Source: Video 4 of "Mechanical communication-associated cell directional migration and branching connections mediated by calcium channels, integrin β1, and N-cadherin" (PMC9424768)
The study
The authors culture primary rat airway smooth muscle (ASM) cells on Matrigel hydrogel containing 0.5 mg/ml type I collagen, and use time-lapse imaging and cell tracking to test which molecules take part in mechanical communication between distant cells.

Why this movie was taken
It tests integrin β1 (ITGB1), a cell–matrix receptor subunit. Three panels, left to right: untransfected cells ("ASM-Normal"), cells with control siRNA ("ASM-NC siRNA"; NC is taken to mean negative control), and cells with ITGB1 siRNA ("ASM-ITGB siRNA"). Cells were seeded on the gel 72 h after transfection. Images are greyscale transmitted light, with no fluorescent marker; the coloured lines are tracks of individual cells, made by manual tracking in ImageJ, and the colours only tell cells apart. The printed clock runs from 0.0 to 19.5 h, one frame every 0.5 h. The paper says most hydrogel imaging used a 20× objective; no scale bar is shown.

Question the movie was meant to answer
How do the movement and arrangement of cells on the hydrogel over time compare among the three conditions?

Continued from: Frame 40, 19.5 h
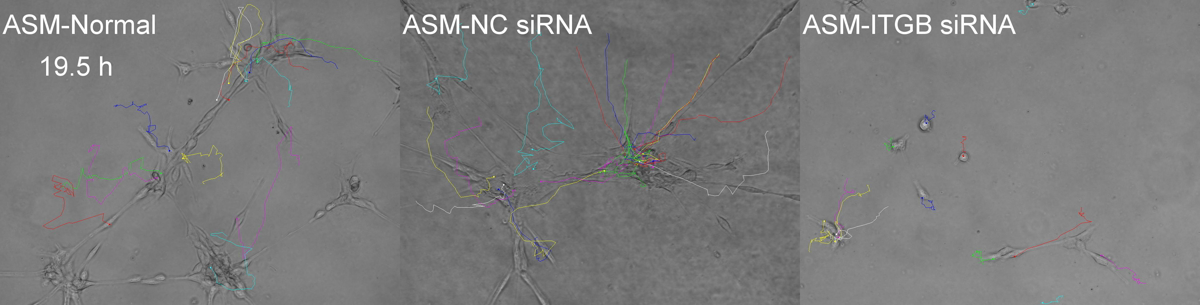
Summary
Airway smooth muscle cells build contractile networks by gripping the gel, extending processes, joining end to end and pulling. Control-siRNA cells, the most crowded, did this first. They linked within 0.5 h, converged on one hub by 1.5–4 h, joined neighbouring groups by 5 h, and ran a cable between hub and side aster by 10 h. They then mainly compacted. Untransfected cells stayed mostly round at 4 h, formed chains around 7 h, stretched, lost and remade links between 9 and 13.5 h, and ended as star-shaped hubs joined by straight strands. ITGB1-siRNA cells stayed mostly round and nearly stationary to about 14 h. Exceptions were a few early spindles, one end-to-end pair from 6.5 h, two probable divisions and one small local cluster. From 14.5–15 h several spread, and by 17.5 h about five made a bent chain. Myosin pull transmitted through integrin adhesions probably drives assembly. Fibres and forces were not imaged, but gel above the control hub moved toward it over the first hours, so traction on the matrix is visible.

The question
The movie answers it partly. Both control conditions assemble branched networks. The negative control does so sooner, with tracks converging on a hub (4.0 and 10.0 h); this survives correction for a slow slide of its whole field. Untransfected cells assemble later, with more wandering, reversible paths (13.5 and 19.5 h). Most tracked ITGB1-siRNA cells stay within about two cell diameters of their start at 13.5 h, then assemble locally by 17.5–19.5 h. This supports a role for ITGB1 in spreading, movement and network formation. It does not isolate a role in distant communication, because poor adhesion alone would block pulling and sensing. Knockdown cells are sparser, knockdown is not shown, and each condition has one field. The controls also differ in the paper's N-cadherin movie, and untransfected cells in another of its movies form networks by 3.5 h, so field and density matter.

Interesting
First, round control-siRNA cells moved toward the cluster before visibly spreading (1.5–3.5 h). The gel beneath moved the same way but only a fraction as far, so hauled gel explains only part. One cell had a visible tether; the other probably crawled or had unresolved processes. I am fairly confident, though the gel texture may lie below the surface. Surface beads, membrane labelling and blebbistatin would separate these.

Second, the untransfected vertical chain broke (10.0 h), rejoined along the same line (10.5 h) and parted again (12.0 h), while the oblique chain thinned to a thread and thickened without clearly breaking. Aligned collagen could act as a memory of earlier pulling, but the second break shows it would not be enough to hold a link. Confidence is low, since the same partners might simply regrow processes. Reflection or second-harmonic imaging of collagen, with collagenase or laser cutting between cells, would test it.

Third, ITGB1-siRNA doublets held together while unspread, and several cells spread within an hour or so of each other and then joined. Cohesion may outlast gel adhesion, with later β1 recovery or αv compensation. In related work with these cells, N-cadherin supports branching but not directed migration (PMC11118126). I am confident of the late assembly, not its cause. Single-cell β1 staining over time, αv blockade, N-cadherin blockade and density-matched seeding would help.

